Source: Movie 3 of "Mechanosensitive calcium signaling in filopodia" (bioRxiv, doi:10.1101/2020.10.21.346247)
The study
The authors use optical tweezers to pull on individual filopodia (thin membrane projections) of cultured cells through attached microbeads, and monitor calcium inside the filopodia with a fluorescent sensor.

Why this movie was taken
Most of the study's filopodia were induced with myosin X; here they were induced in a wild-type HEK-293 cell by constitutively active GFP-Cdc42 (Q61L). A fibronectin-coated bead held in the optical trap applies force to the tip of one filopodium; in this setup the stage carrying the cell is moved away from the trap, typically at about 5 nm/s. Two beads are in view, and the caption does not say which is trapped. Green is the sum of the calcium sensor GCaMP6f (brighter when calcium rises) and GFP-Cdc42, which gives a background. Left panel: bright field plus green; right panel: green only. The printed clock runs from 0 to 436 s; this file has 110 frames, about 4 s apart (recorded at 2 frames per second). No scale is given.

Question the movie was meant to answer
Does the green signal in a Cdc42-induced filopodium change while it is pulled, and if so, when and where?

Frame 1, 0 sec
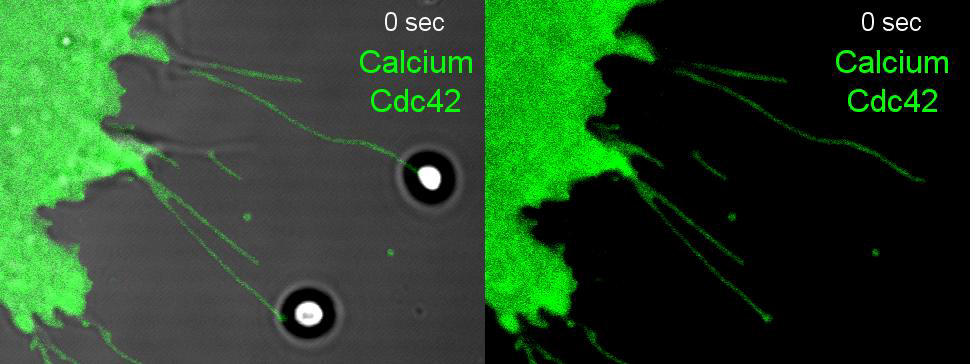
This HEK-293 cell has been pushed into making filopodia by Cdc42 locked in its GTP-bound state. From other work, active Cdc42 drives such protrusions through effectors such as IRSp53, N-WASP and formins, which shape the membrane and polymerise actin into a parallel bundle. Integrins near the tip can bind fibronectin and couple it, through adaptor proteins, to that bundle, while actin flows rearward toward the cell. Pulling a bead away therefore loads the tip adhesion, the membrane and the actin core together. The experiment asks whether this load raises calcium in the shaft, for instance by opening channels in its membrane.

At the start, the cell margin bears several long filopodia, and two of them reach beads. The one to the farther bead is gently wavy, which could mean slack or contacts with the coverslip; the one to the nearer bead runs almost straight from a tapered root it shares with an unbeaded neighbour, a useful internal comparison. All the shafts are faint, with no obvious local flare, which suggests low resting calcium over the GFP-Cdc42 background. The brighter cell body and root need not mean more calcium, since thicker cytoplasm holds more sensor and more GFP.

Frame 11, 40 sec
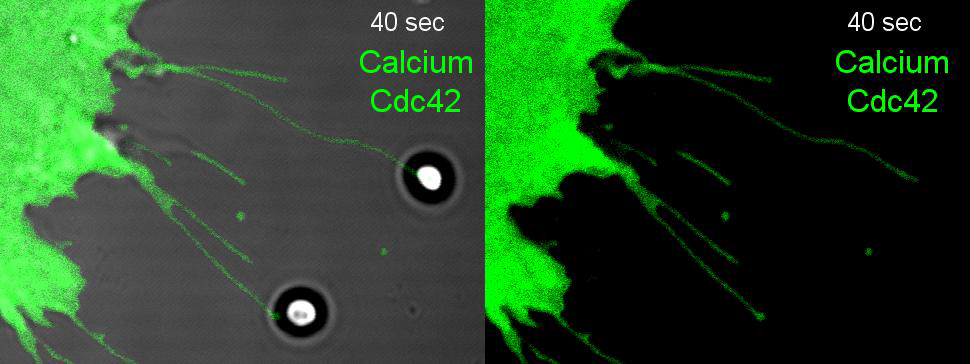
The trap is pulling on the filopodium attached to the farther bead: that bead stays put while the cell, the loose specks and the nearer bead all shift together, away from it. The pulled shaft keeps its bends, and these ride with the stage, so the shaft is probably stuck to the coverslip and only its end near the bead is being loaded. Its signal stays faint, with no flare at tip or shaft, so no calcium response is detectable there yet.

The filopodium on the untrapped bead flashes instead. At 12 s its tip doubles in brightness and its shaft brightens about 1.6-fold, fading by 24 s, with repeats at 28 and 36 s. Its beadless neighbour and the pulled filopodium do not follow, and the bead's focus barely changes, so brief calcium entry fits. Pulling by the trap is evidently not required, although this filopodium may load itself by tugging on its bead.

A looped membrane fold appears at the pulled filopodium's base, and a thin web pushes outward between the nearer pair, perhaps ruffling driven by active Cdc42. The cytoplasm behind that pair brightens from about 20 s; thickening, focus or a local calcium rise could explain it.

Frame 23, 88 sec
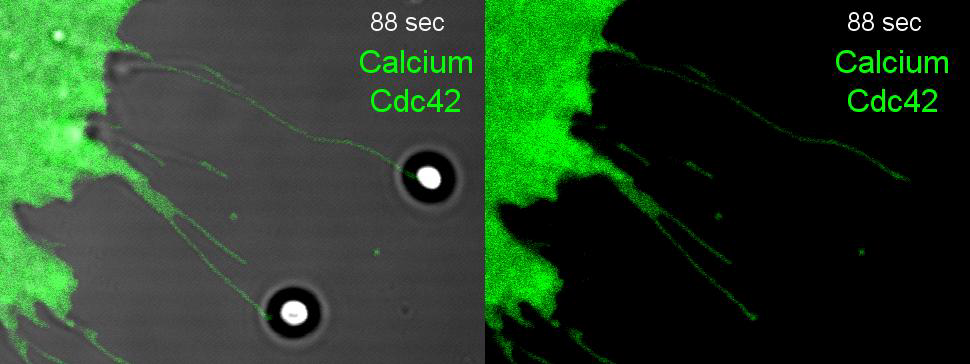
The pulled filopodium still shows no calcium response. Its shaft stays faint, slightly fainter by 88 s. Its bends still travel with the stage, and only the stretch between the last bend and the tip lengthens, by roughly a tenth. Its visible end has shifted toward the cell relative to the bead, so the tip attachment may be slipping or the bead turning, and little load has probably built up. The filopodium on the untrapped bead stays quiet after its early flashes.

The bright cytoplasm behind the other pair fades from about 56 s, so that brightening was transient. A passing calcium rise would fit, but the cell body dims in steps as both beads change appearance, so refocusing explains much of it. The web between that pair extends outward until about 72 s and then holds, perhaps fed by Cdc42-driven actin assembly.

The unbeaded filopodium beside the pulled one bends and swings toward it from about 72 s, and lies almost against the shaft by 88 s. Much of it, and the fold at its base, has left the focal plane, since they remain visible in bright field while losing signal. This weakens it as a control.

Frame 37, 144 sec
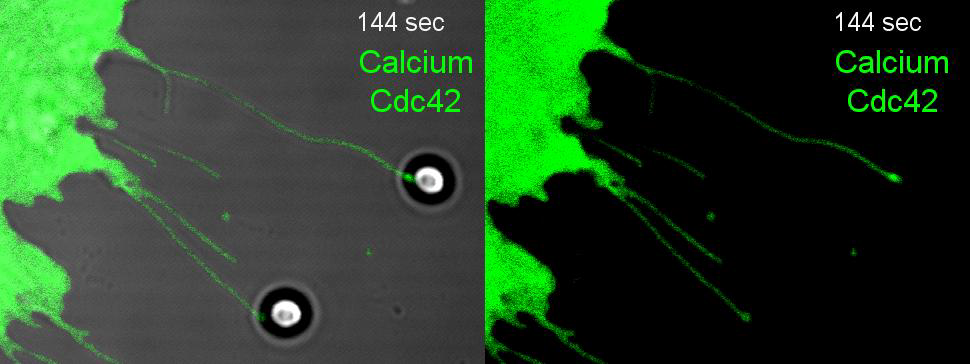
The pulled filopodium begins to respond at its tip. At 104 s the tip at the trapped bead roughly doubles its brightness for one frame; it flickers again from 112 s and reaches almost three times its early level by 144 s, when the distal shaft brightens too. The filopodium on the untrapped bead does not follow these pulses, and both beads look almost unchanged across the first. A local calcium rise, perhaps through channels in the loaded membrane, fits best, though GFP-Cdc42 gathering at the adhesion could add to it.

The tip largely stops slipping along the bead by about 116 s. The trapped bead then shifts slightly sideways and its centre darkens much more than the other bead's, so the filopodium is probably starting to displace it in the trap, although focus drifts as well.

The cell body brightens gradually along with that focus drift, which does not show calcium spreading from the tip.

The unbeaded neighbour falls across the pulled shaft by about 92–100 s, and its free end then hangs beyond it as a hooked side process, dimmer by 144 s. A bulb forms near the pulled root around 112–116 s and then flattens. The web between the other pair draws back, leaving two separate shafts.

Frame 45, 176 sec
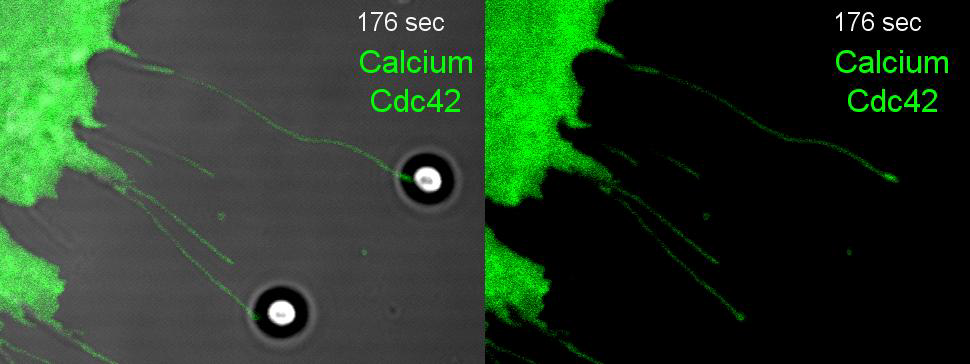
The pulled filopodium keeps its tip signal but shows no further rise. Its tip dips at 148 s, is bright again at 160–164 s, then fades by 176 s while remaining the brightest point on the shaft. The cell body, neighbouring lobe and other shafts dim too, mostly between 164 and 172 s, as both beads change appearance. Focus therefore probably explains much of the fading, though a falling cell-wide calcium level could contribute. The earlier tip pulses are not explained this way.

The trapped bead starts to creep toward the cell at about 156–160 s, by roughly a third of the stage's motion over this interval, and the tip stays beside it. The attachment now holds and probably draws the bead from the trap centre. The bends of the shaft still move with the stage, so this load seems to be borne mainly by the end beyond them.

The hooked process, the end of the former unbeaded neighbour, sharpens at 148 s, then swings toward the shaft and seems to merge alongside it. A brighter segment remains there, perhaps from overlap or fusion. Closer to the cell, the root loses signal yet persists in bright field, so it has probably left focus rather than broken.

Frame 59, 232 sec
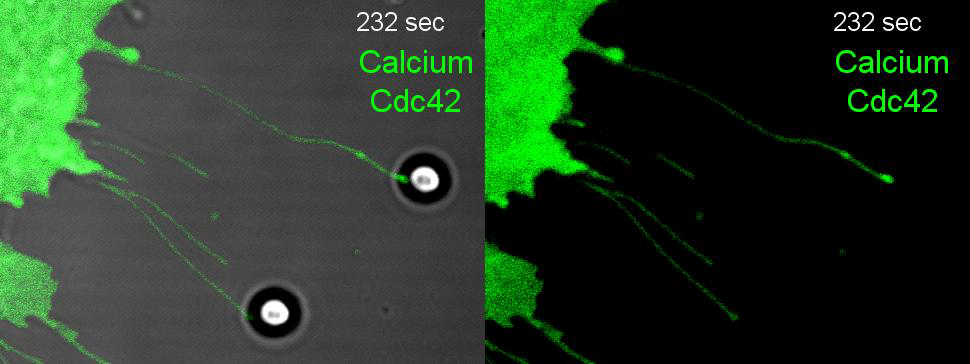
The pulled filopodium now gives its first clear flashes along the shaft. Its tip brightens again from 200 s; at 216 s the signal jumps most strongly from mid-shaft to the bead, drops back by 220 s, then rises again at 224 s and peaks at 228 s, reaching well down the proximal shaft. By 232 s much of this has faded, leaving a bright tip and a spot further back, first distinct at 228 s. The other filopodia show no matching flash and the trapped bead's appearance changes little between bright and dim frames, so refocusing explains this poorly. Brief calcium entry near the loaded tip fits better, since the distal end brightens most, although the spot could be a membrane swelling or GFP-Cdc42 cargo.

The trapped bead continues to creep toward the cell, about half as far as the stage moves. The filopodium is therefore probably bearing load, mainly in the stretch beyond its last bend, which has lengthened by about a quarter since the start while the bends stay fixed relative to the coverslip.

The cell body dims by 184 s, then recovers by 224–232 s in step with focus. A round bulb appears at the pulled root by about 192–196 s and enlarges, probably as membrane and cytoplasm collect there.

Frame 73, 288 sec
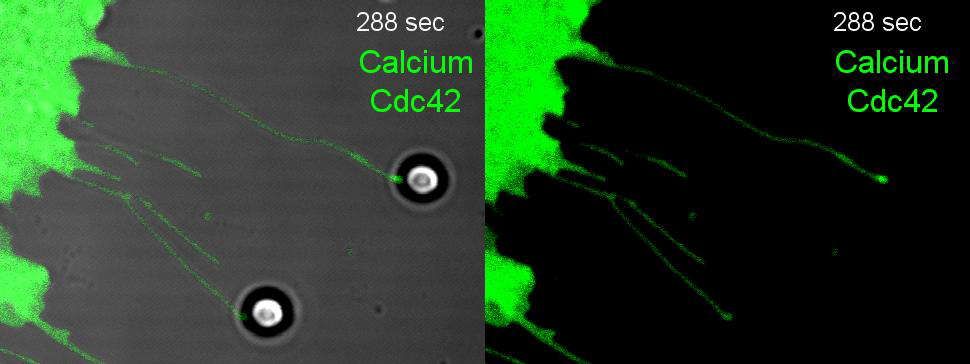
The pulled filopodium fires a longer flash: from 236 to 248 s its signal is high along most of the shaft as well as the tip, while the other filopodia stay faint and the cell body does not flare with it. The stretch nearer the tip peaks at 236–240 s and the half nearer the cell at 244 s, as the distal shaft is already dimming, so the rise seems to spread from tip toward cell. After a fading at 252 s and a weaker pulse at 256 s the shaft is quiet until 284 s, when almost its whole length brightens for a single frame. Such quick rises and falls fit calcium pulses better than GFP-Cdc42 transport, though the shaft moving briefly into focus remains possible. The spot behind the tip keeps its distance through this interval, as a local swelling would.

The trapped bead creeps toward the cell by roughly a third of the stage's motion, so the attachment probably still bears load.

From about 252 s the cell body and especially the neighbouring lobe brighten steadily without the shaft following, perhaps through focus, calcium or thickening. The root bulb shrinks into the margin, while the other pair joins into a shared stem, probably by zippering.

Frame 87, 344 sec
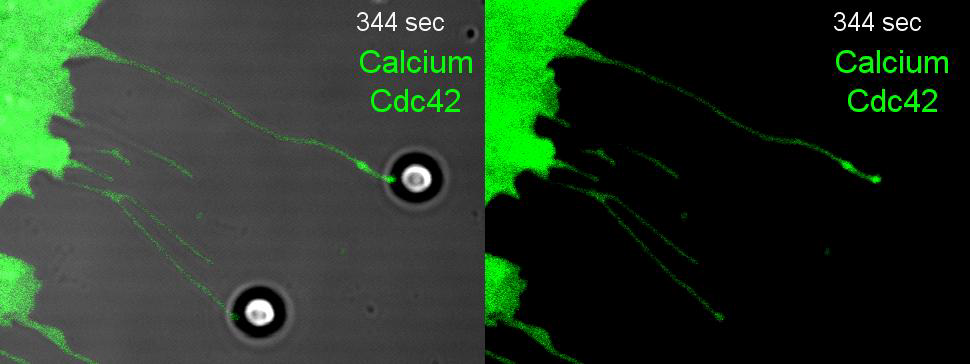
The pulled filopodium keeps firing. It flashes along its whole length at 292 s, is quiet at 296 s, then brightens over several frames: the distal shaft leads at 300–308 s and the half nearer the cell peaks at 312 s, before most of the shaft dims by 316 s. Another strong flash at 336–340 s again reaches the proximal shaft late. The other filopodia stay faint and the trapped bead's focus does not follow the shaft's jumps, so repeated calcium entry near the loaded tip, spreading toward the cell, fits well. The cell body and lobe dim between 296 and 308 s as both beads change appearance, so focus probably explains that.

The bright swelling behind the tip travels. It moves toward the tip from 296 s, by about half the bead's apparent width, reaches it by 316 s, then drifts back toward the cell from about 324 s. A mobile membrane bulge or cargo fits this better than a fixed swelling; the return may ride rearward actin flow, as myosin X patches sometimes do in other filopodia (PMC6689027).

The trapped bead now follows roughly three-quarters of the stage's motion, so the filopodium is probably bearing growing load. A rounded protrusion also bulges from the margin below the root, perhaps Cdc42-driven.

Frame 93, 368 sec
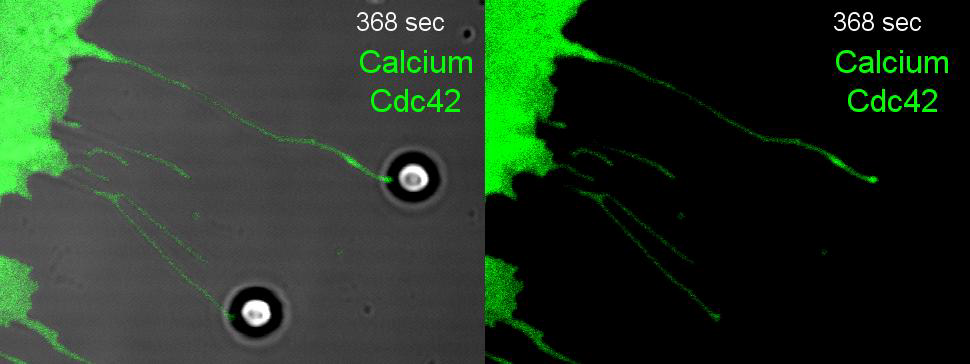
The pulled filopodium gives another brief, weaker flash. At 352 s its signal rises along most of the shaft and falls back by 356–364 s; a small distal rise at 368 s is close to frame-to-frame variation. The other filopodia stay faint and the trapped bead's focus does not track the flash, so short calcium entry into this shaft still fits. The tip stays bright throughout.

The trapped bead now moves toward the cell almost as far as the stage does. The filopodium is therefore barely lengthening and probably pulling the bead further from the trap centre, although a bead escaping the trap would look the same. The last bend keeps its place relative to the coverslip. The swelling lengthens and continues its return toward the cell, perhaps with rearward actin flow.

The rounded protrusion at the margin flattens. A small knob just below the pulled root brightens at 348–352 s and subsides, then the root itself brightens by 364–368 s, probably as cytoplasm fills it or calcium rises there.

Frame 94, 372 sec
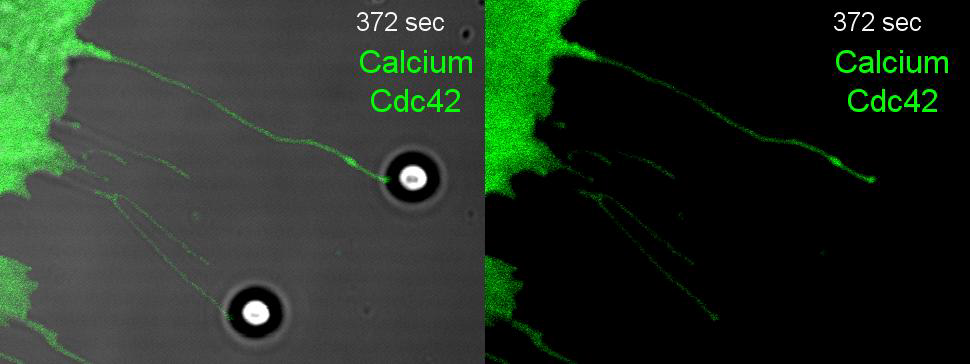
The pulled filopodium keeps its signal while the rest of the cell loses much of its own. Between 368 and 372 s the cell body dims abruptly, along with the neighbouring lobe, the other filopodia and even the loose specks. Both beads' centres change together, so a focus shift probably explains most of this dimming; a cell-wide calcium fall could add to it but would not dim specks outside the cell.

Against that drop, the pulled shaft looks slightly brighter and more continuous from root to bend, while its tip dims and the distal swelling stays bright. A small calcium rise in the shaft is possible, but the refocusing could equally have brought the shaft into plane and taken the tip out, so I would not count this as another flash.

The tip still meets the trapped bead and the bend remains, so the attachment holds. The root dims with the cell body, making focus a likelier cause of its recent brightening than I allowed.

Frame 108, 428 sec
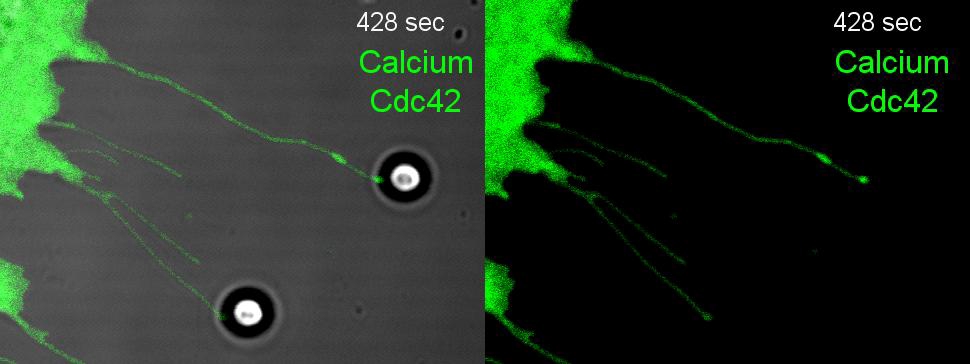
The pulled filopodium still flickers, but now mainly on the cell side of its last bend. That part of the shaft roughly doubles at 384–388 s and again at 404 s, with smaller rises at 412–416 and 428 s, while the distal stretch near the bead barely changes. The other shafts show nothing of this size, so brief calcium rises remain plausible; the site of strongest signal has shifted away from the loaded end. The tip recovers to a bright point by about 400 s, through lasting calcium, GFP-Cdc42 gathered there or better focus. The cell body, neighbouring lobe and other filopodia all brighten from about 392 s, which fits refocusing.

The trapped bead still follows the cell at about the stage's rate, so the filopodium is hardly lengthening. Load may have stopped rising, and a bead slipping out of the trap now seems more plausible. The swelling contracts to a compact spot and ends slightly closer to the cell relative to the tip, which weakly supports rearward transport.

The pulled root, bright at 380 s while the cell body was still dim, spreads into a broad, dimmer wedge by 428 s, probably through membrane remodelling. The other pair's shared stem becomes visibly continuous with the margin again.

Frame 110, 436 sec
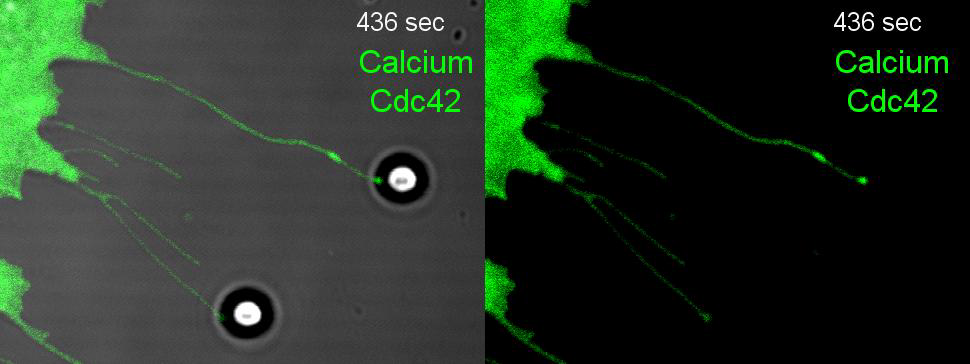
The pulled filopodium ends the recording still attached. Its shaft dims at 432 s and recovers by 436 s, another small flicker, while its swelling and tip stay lit; the slight dimming of the cell body by 436 s comes with altered bead centres, so focus explains it better than falling calcium.

The trapped bead jumps toward the cell between 428 and 432 s, about five times as far as the stage moves, then holds. The tip hardly moves with it, so the bead closes on the tip. It may have slipped further from the trap or rolled on its adhesion; a filopodium pulling a bead out of the trap is known from other work (PMC6689027). The swelling shifts slightly cellward, perhaps with rearward actin flow.

Overall, the loaded filopodium brightened repeatedly, first at its tip from 104 s and most convincingly along the shaft at 216–248, 284–312 and 336–340 s, without matching flares in its neighbours. Intermittent calcium entry fits best. The untrapped filopodium's early flashes show that trap pulling is not the only trigger; GFP-Cdc42 and focus prevent certainty, and the movie does not identify the channel.

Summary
Locked-active Cdc42 keeps this HEK-293 cell making filopodia and remodelling its margin. One filopodium holds the trapped fibronectin bead, probably through integrins linked to its actin bundle, as known elsewhere. At first the bead stays put and this shaft is quiet (0–88 s) while its tip slips along the bead; the filopodium on the untrapped bead flashes at 12, 28 and 36 s. The pulled tip pulses from 104 s and is bright by 144 s, as slippage largely ends. From about 160 s the bead creeps toward the cell, so the attachment probably bears load, and the shaft flashes at 216, 224–228, 236–248, 284, 292, 300–312, 336–340 and, weakly, 352 s. By about 352 s the bead nearly keeps pace with the stage, so stretching has almost stopped or the bead is leaving the trap; it jumps cellward at 428–432 s. Smaller flickers continue on the cell side of the last bend (384–388, 404 s) to the end.

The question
Yes, the signal in the pulled filopodium changes: first at the tip (104 s, stronger by 144 s), then in repeated shaft flashes from 216 s. In the longer ones the distal shaft brightens first and the part nearer the cell peaks about 4–8 s later (236–244, 308–312 s), so the signal seems to spread from tip toward cell. Neighbouring filopodia show no matching flashes. Frame-to-frame changes in the cell body follow the beads' focus, whereas the shaft's do not, so a local calcium rise is likely. It remains unproven because GFP-Cdc42 shares the channel, the shaft could move in depth, force is not shown, and there is one pulled filopodium without an unpulled period. The untrapped filopodium's early flashes also show that such signals can occur without the trap. The channel is not identified; L-type channels act downstream of integrins in cancer-cell filopodia (PMC5146291) and are one candidate.

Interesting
First, the shaft stays bent because its bends do not move relative to the coverslip, so it is probably stuck there. Only the stretch beyond the last bend lengthens, by about 30%, mostly before 300 s, by stretching or by growth at the tip, as in pulled myosin X filopodia (PMC6689027). Yet the flashes travel past this anchored bend, so calcium may spread beyond the loaded part. The fixed bends are measured; the adhesion is a guess. Trap-force records with labelled actin and adhesions would test it.

Second, a distal swelling, present from 228 s, moves to the tip between 296 and 316 s and then back toward the cell. It could be a membrane bulge or cargo returning on rearward actin flow. The movement is sure, its cause is not; separately coloured membrane, actin and Cdc42 markers would tell.

Third, the filopodium on the untrapped bead flashes only early, then stays quiet, while the pulled one starts later and keeps firing. Adhesion or self-generated tugging may suffice for occasional signals, with sustained load promoting repeats. Confidence is low with one of each. Trapping each bead in turn, with a red calcium sensor and with external calcium removed, would test this.

